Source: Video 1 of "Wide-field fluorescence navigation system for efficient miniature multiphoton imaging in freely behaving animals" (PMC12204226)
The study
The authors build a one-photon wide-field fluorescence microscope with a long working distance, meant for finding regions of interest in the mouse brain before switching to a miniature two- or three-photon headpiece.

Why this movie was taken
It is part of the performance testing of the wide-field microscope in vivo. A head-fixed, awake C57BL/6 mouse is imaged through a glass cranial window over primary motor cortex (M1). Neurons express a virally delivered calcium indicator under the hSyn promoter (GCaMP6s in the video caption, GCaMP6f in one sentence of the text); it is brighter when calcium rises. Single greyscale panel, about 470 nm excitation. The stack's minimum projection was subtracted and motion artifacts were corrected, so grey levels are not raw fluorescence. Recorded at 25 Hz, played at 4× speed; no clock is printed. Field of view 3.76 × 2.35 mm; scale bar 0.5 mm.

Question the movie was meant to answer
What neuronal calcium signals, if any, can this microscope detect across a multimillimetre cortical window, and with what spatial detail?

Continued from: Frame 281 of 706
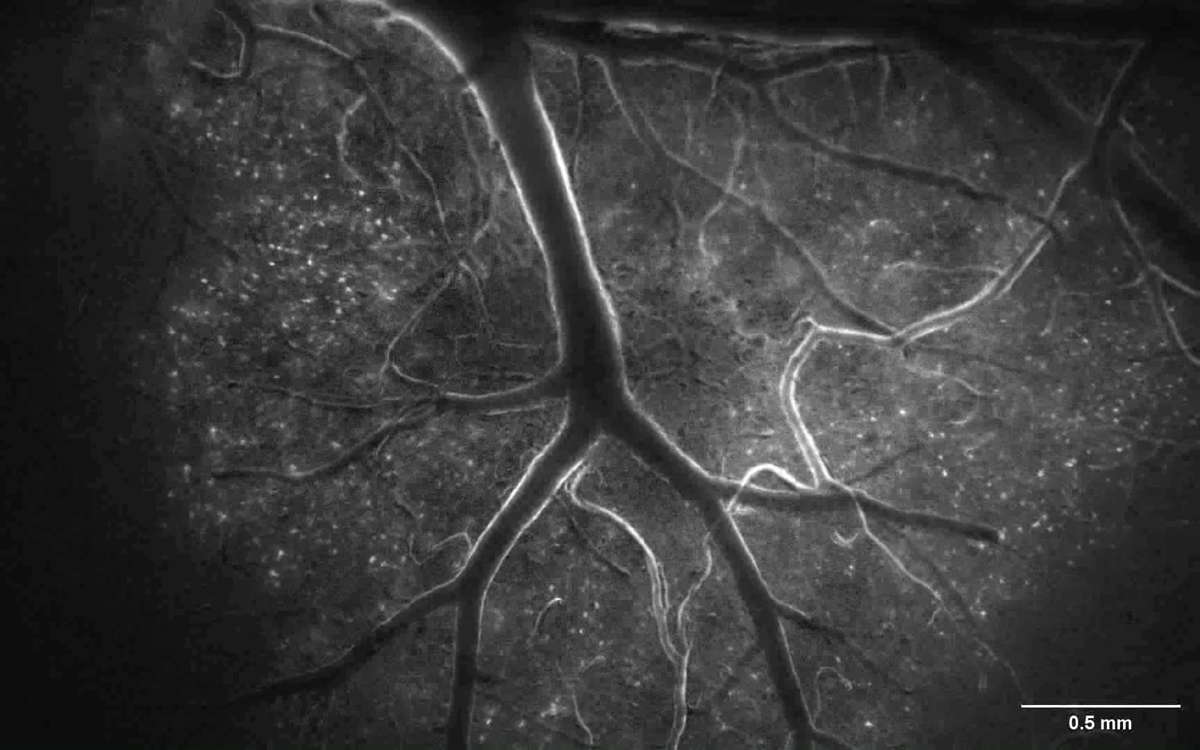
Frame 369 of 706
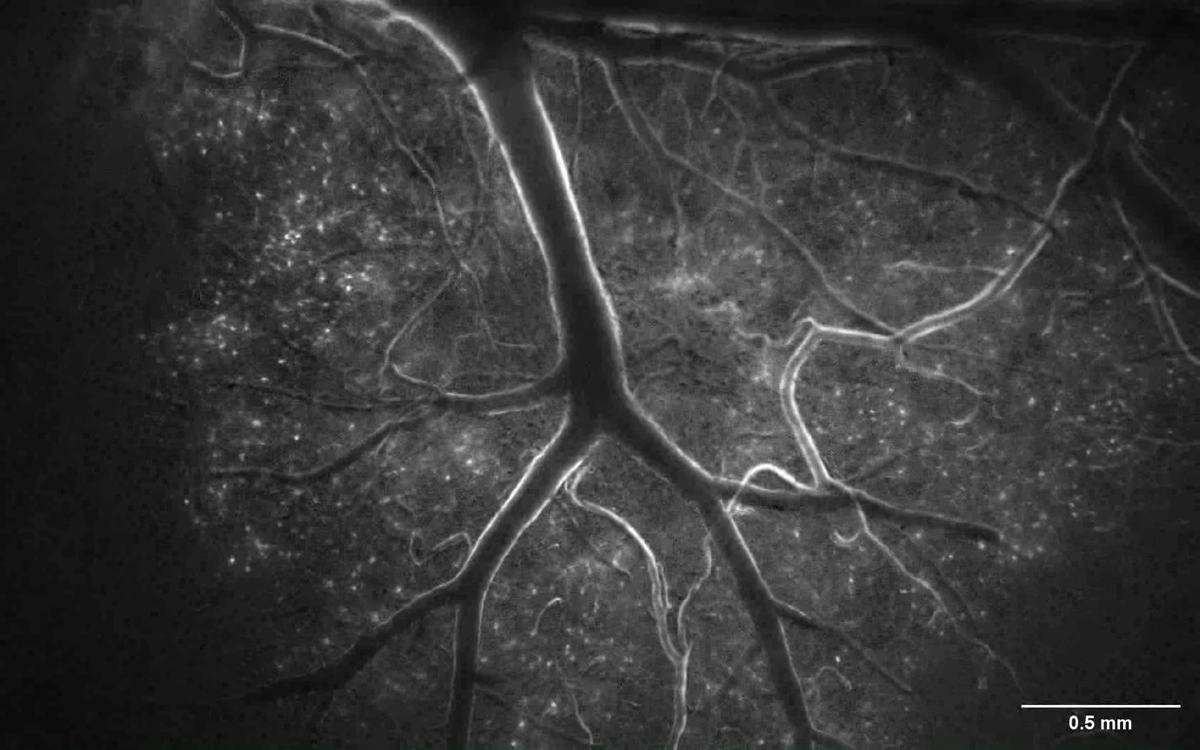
Small groups of neurons in the dense patch become active while the patch as a whole does not. Over about 3.5 s (14 s if frames were skipped), its somata dip to a low in the first quarter and then recover only to about their starting level. Two compact groups nearer the patch centre brighten progressively late in the interval, each within a local glow, while nearby cells stay dim. Shared input or recurrent excitation could recruit such neighbours together, and out-of-focus cells and neuropil probably add to the glow. Dimming and brightening within a few hundred micrometres favour real calcium changes over bleaching or uniform focus drift.

Tissue between the side branch and lower vein branch also builds a glow, ending with a small bright cluster beside the vein. Across the vein, neuropil near the vein brightens around midway and then contracts to a persistent patch. Neuropil inside the loop loses about a fifth of its glow, and cells beyond the loop dim early and only partly recover.

A fine vessel crossing the dense patch turns from bright to dark after the somata brighten. Delayed filling with absorbing blood would fit local neurovascular coupling, but the looping vessel does not widen, so a slight focus change remains plausible.

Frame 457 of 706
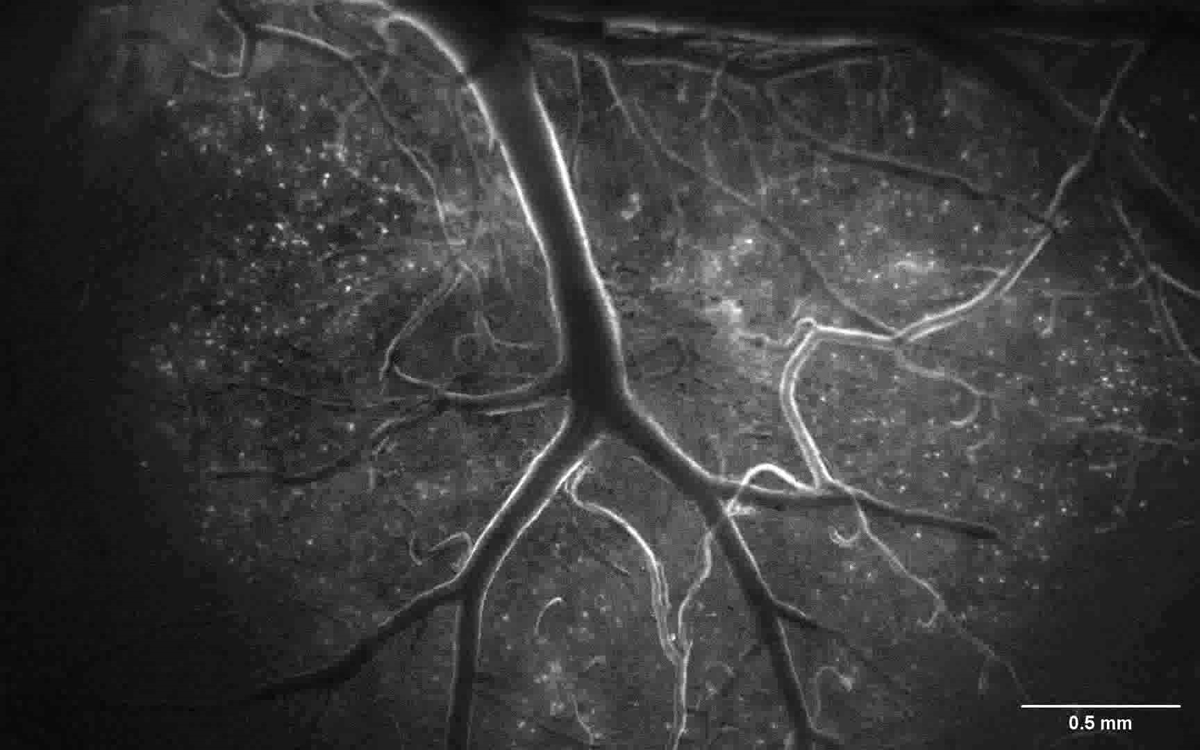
Activity swings back across the large vein: calcium falls in much of the dense patch and rises around the looping vessel. Over about 3.5 s (14 s if frames were skipped), the dense patch loses its surrounding glow first, while its two compact groups stay bright. Those groups then fade, the lower one most completely, leaving scattered upper somata. Neuropil sinking before somata would fit shared input subsiding while cell bodies still hold calcium.

From about a third of the way through, many somata beyond the looping vessel brighten and remain visible, as they did around frame 205. Neuropil on the vein-facing side of that vessel intensifies, with a second glow forming above its far arm. This recurrence suggests that the territory is recruited repeatedly, probably by common input, though slight refocusing may sharpen its cells and compression exaggerates the final glow.

Fine vessels in the dense patch brighten as its glow falls. Reduced blood volume is possible, but the looping vessel keeps its calibre, so focus drift remains plausible.

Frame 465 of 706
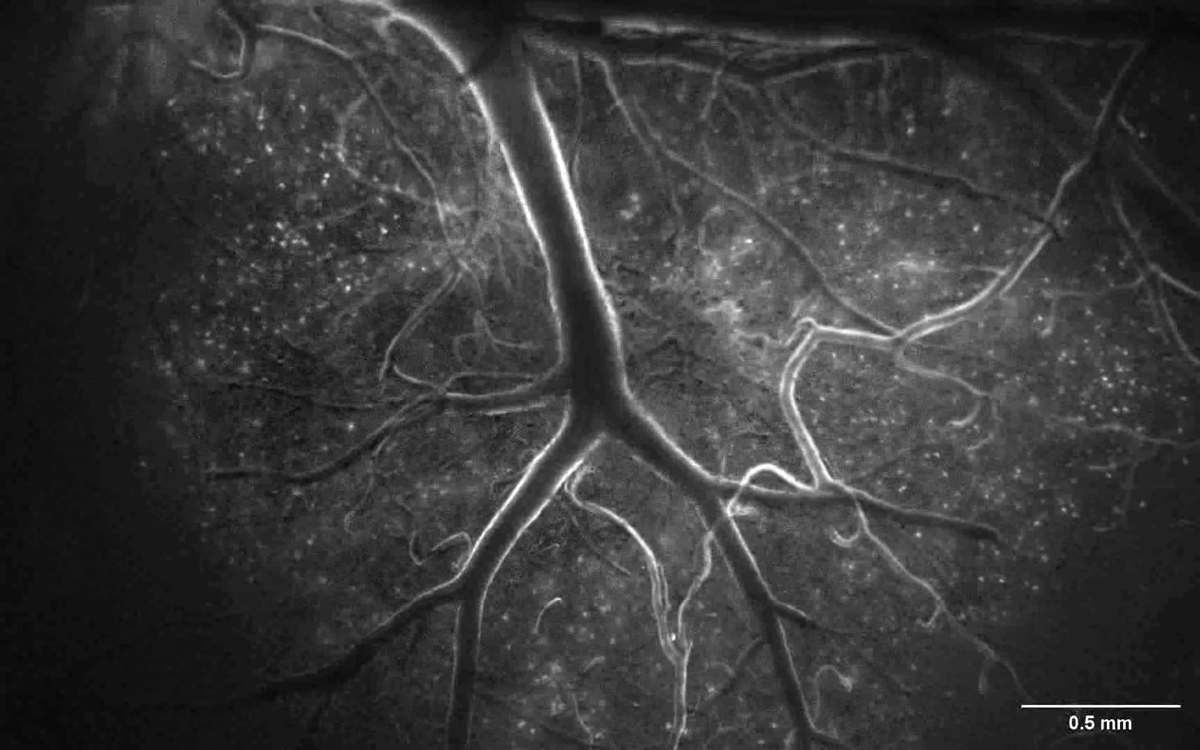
Neuropil calcium around the looping vessel begins to ease just after its rise, while cell bodies stay bright. The loss is small, only about 5% on the vein-facing side and above the far arm, and is greatest in the last step, yet somata beyond the vessel remain visible. Tissue between the lower vein branches dims by a similar fraction. Shared input ending before somatic calcium clears would fit, as suggested earlier for the dense patch, but the interval is only about 0.3 s (1.3 s if frames were skipped), so this is at most the start of a decline.

In the dense patch, the same somata persist and the tissue between them is unchanged. In the final step the walls of the large vein brighten slightly along both sides, while the neuropil does not. That suggests a small movement or pressure change in the awake brain. The large vessels otherwise keep their calibre, which gives no evidence of a vascular response.

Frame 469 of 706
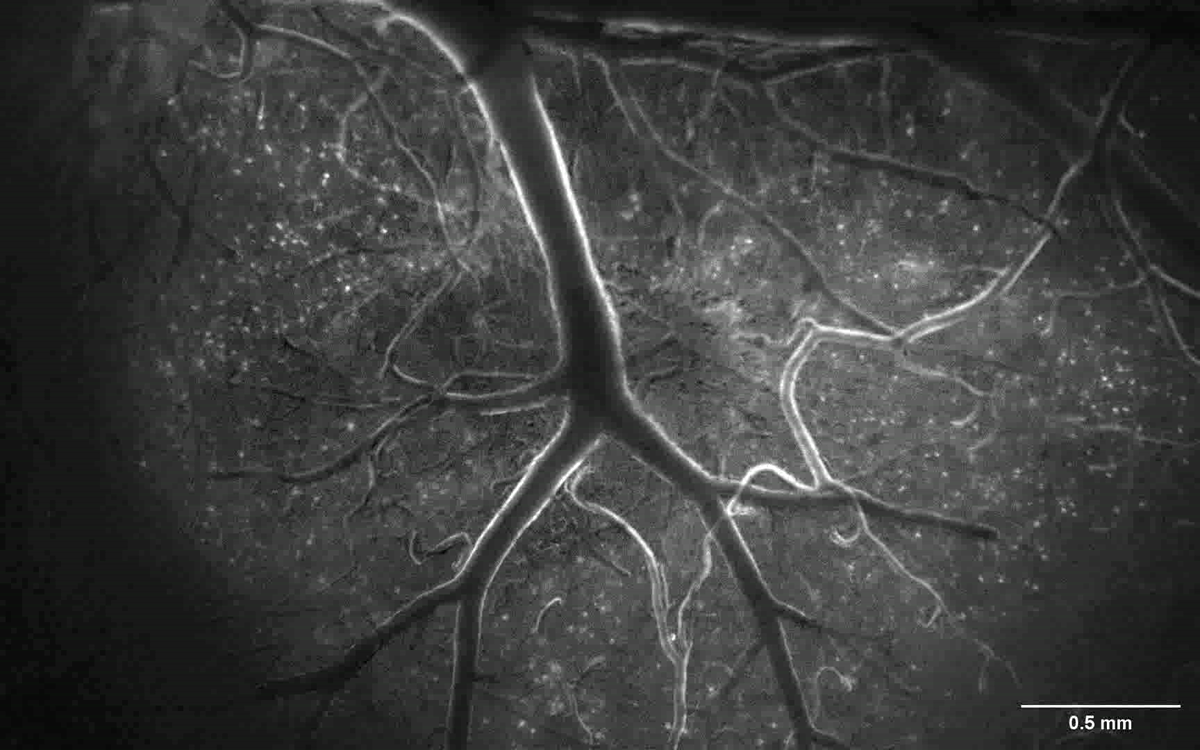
The neuronal population shows no clear new calcium transient; a brief glow passes through the tissue instead. The same somata stand out in the dense patch and beyond the looping vessel, with no gain in contrast, and the neuropil patch on that vessel's vein-facing side persists.

Midway, the tissue between cells brightens in one step, by half or more in the dense patch and below its side branch, but by less than a tenth around the looping vessel. About half or more of this is gone by the next sampled frame. The glow is smooth and dome-shaped, and it spreads past the labelled cells into the dim margin. So sharp a rise and fall, within about 160 ms (640 ms if frames were skipped), is hard to square with GCaMP6s decay, and without recruited somata it is more likely to be extra light reaching the tissue, or a movement that changes illumination, than cortical calcium.

Fine vessels in the margin and below the side branch emerge as dark lines at the same moment. They look like absorbing blood silhouetted against the glow, so they need not have dilated or shifted; no shift larger than a micrometre is seen. The large vessels keep their calibre.

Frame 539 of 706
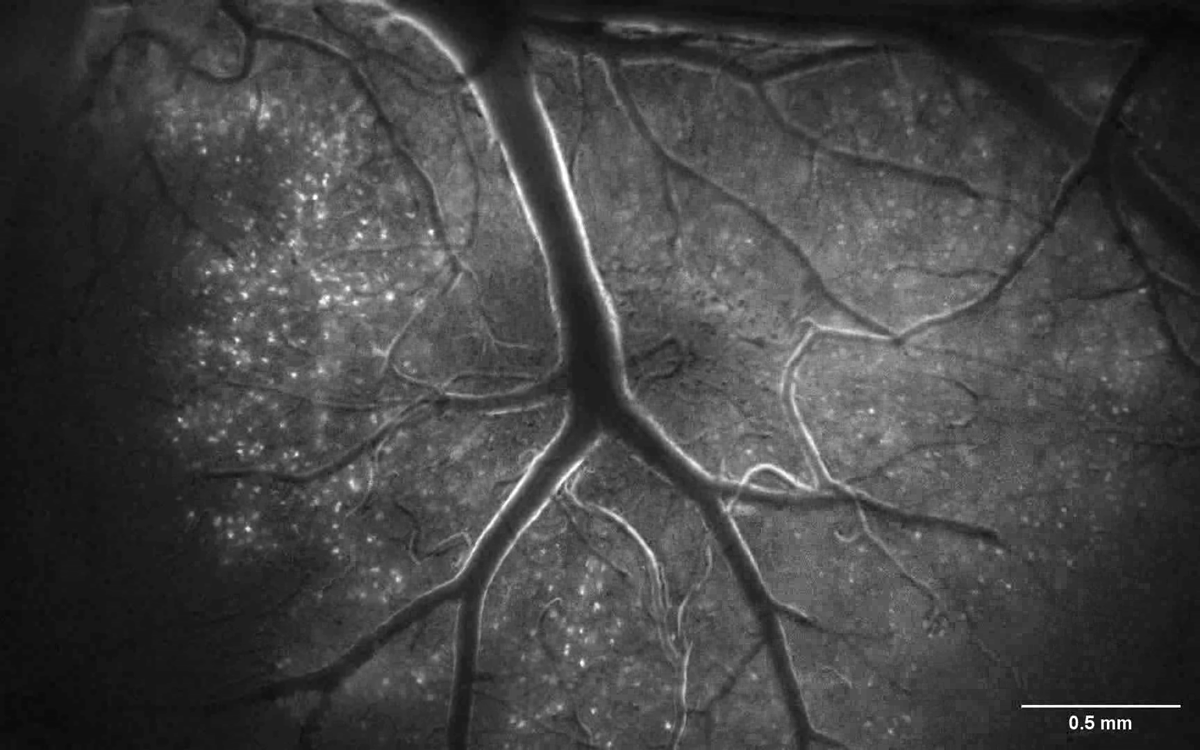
A large population of neurons becomes active together, the largest rise in cell-body signal so far. Over about 2.8 s (11 s if frames were skipped), the dense patch stays subdued at first, then from about midway bright somata multiply through its centre and outer margin. Cells past the side branch rise slightly earlier, and the cluster between the lower vein branches rises in step. Shared drive from movement or arousal could recruit them, but behaviour is not shown. Cells appearing in formerly dim areas suggest that low activity, not just weak expression, had hidden them.

Beyond the looping vessel, somata fade from the start and fewer than half remain bright, and the local neuropil patch dissolves into an even glow. Such opposite changes argue against a uniform focus change.

The looping vessel dilates strongly, from about 32 to 39 µm on its vein-facing arm, while the vein widens by less than 1%. Its walls lose brightness and its far arm turns dark, as more absorbing blood would cause. Widening starts before most dense-patch somata brighten and while nearby cells are fading, so local firing is unlikely to be its only trigger. Locomotion drives robust arterial dilation in awake mice (PMC7556878), so movement or arousal acting on both vessels and neurons is a plausible common cause.

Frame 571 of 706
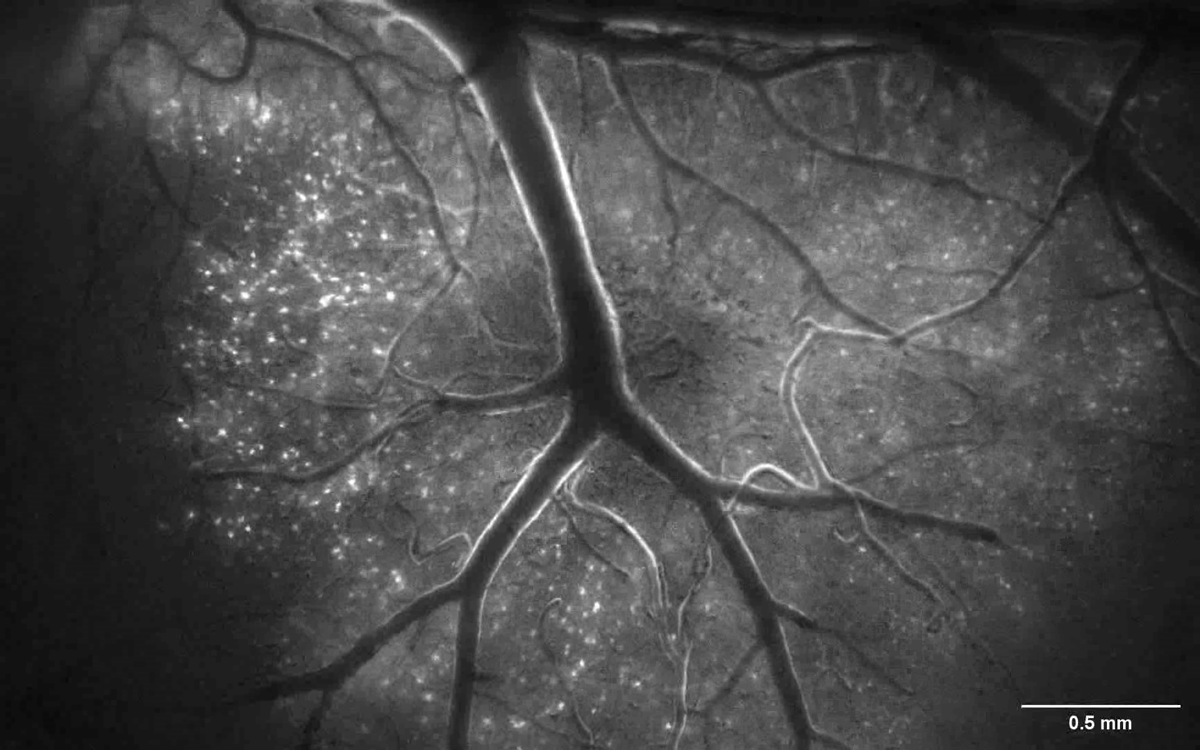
The broad recruitment keeps strengthening in the dense patch, while calcium begins to rise again around the looping vessel. Over about 1.3 s (5 s if frames were skipped), somata in the dense patch's centre and outer margin, past the side branch and between the lower vein branches become brighter still, so firing has probably continued rather than merely left calcium behind. Somata and glow at the top of the dense patch strengthen too.

Across the vein, neuropil on the vein-facing side of the looping vessel brightens, and scattered somata beyond its upper arm become clearer, while tissue past the lower vein branch dims. This local rise fits renewed input, though compression texture changes just before the end and may exaggerate it. With both territories now partly active, earlier swings across the vein need not mean that one suppresses the other.

The looping vessel holds its dilated width of about 39–40 µm and its far arm stays dark, so the extra blood volume is maintained while activity is high. The large vein widens by about 1% at most.

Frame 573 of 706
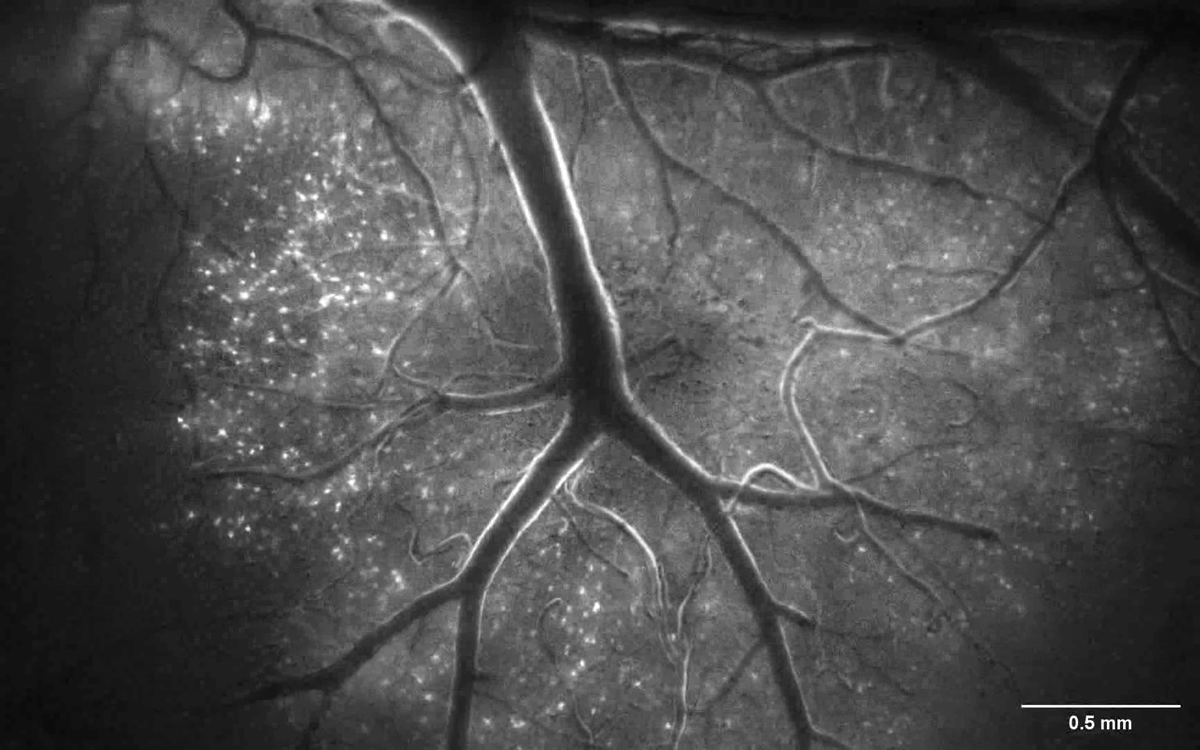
The neuronal population holds the broad activity it had already reached, with no new cell-body transient. The same somata stay bright in the dense patch, between the lower vein branches and beyond the looping vessel, and none clearly switches on or off. Two frames cover about 80 ms (320 ms if frames were skipped), so calcium still bound to GCaMP6 from earlier firing could account for much of this persistence, at least over the shorter time.

The tissue between cells lifts by about 7% on both sides of the large vein, in one step and in nearly equal proportion everywhere, as around frames 67 and 207. Shared neuropil input could do this, and scattered light would carry the rise over the vein and its fork, where few somata resolve. A brief illumination or focus change is the alternative, because somata gain no contrast. The large vein and the dilated looping vessel keep their calibre, so no new vascular response accompanies the step.

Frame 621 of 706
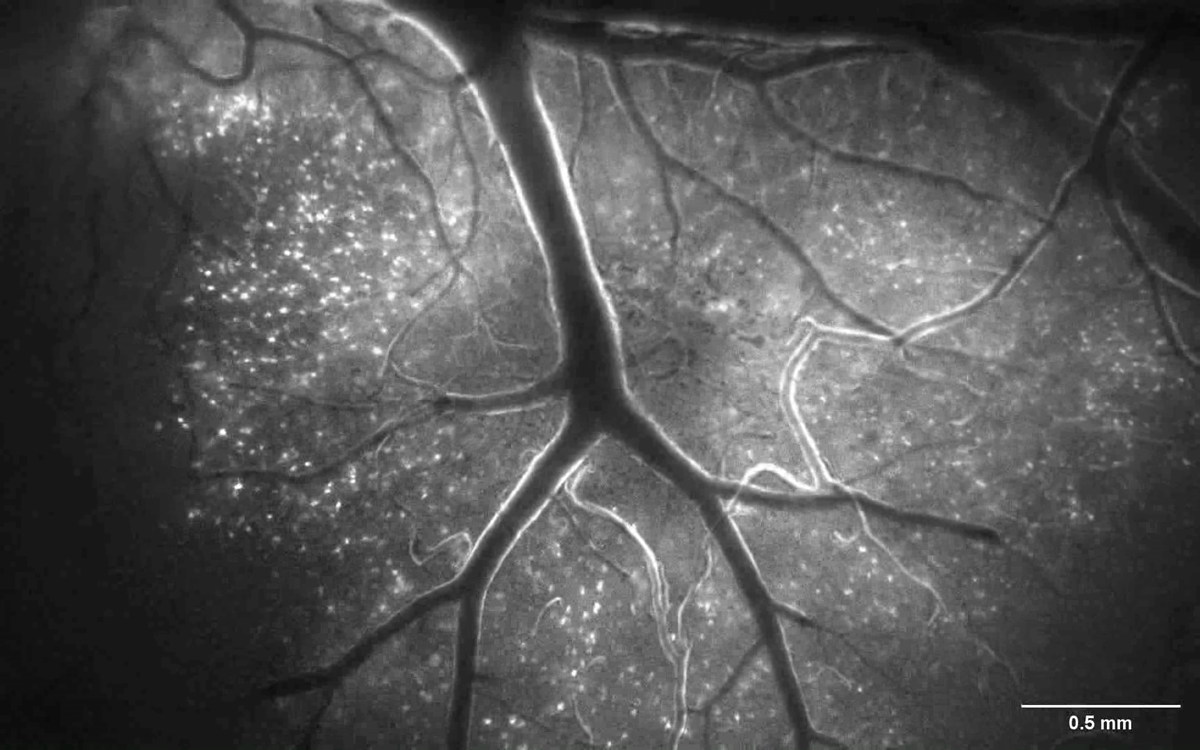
Both cortical territories are now active together: neurons around the looping vessel join the population already firing in the dense patch. Over about 1.9 s (7.7 s if frames were skipped), little changes at first. From about a quarter to halfway through, neuropil glow rises on the vein-facing side of the loop and above its far arm. Many somata there, inside the loop and out toward the far margin become distinct and stay so. Somata in the dense patch remain bright or strengthen slightly, as do those between the lower vein branches. Widespread input, perhaps linked to arousal or movement, could drive both, and this co-activity further weakens any idea that one territory suppresses the other.

The looping vessel meanwhile relaxes from its peak dilation, from about 40 to 37 µm on the vein-facing arm, and its far arm turns from dark to bright. Local activity is rising here, so the narrowing does not simply follow the nearby cells; it may be recovery from the earlier, wider drive. Less blood over the tissue would raise the apparent signal along the vessel and might add a little to the glow beside it. In other cortex imaging, vessel size alone changes apparent cell fluorescence (PMC12119086). Distant somata gaining contrast against their surroundings are harder to explain that way.

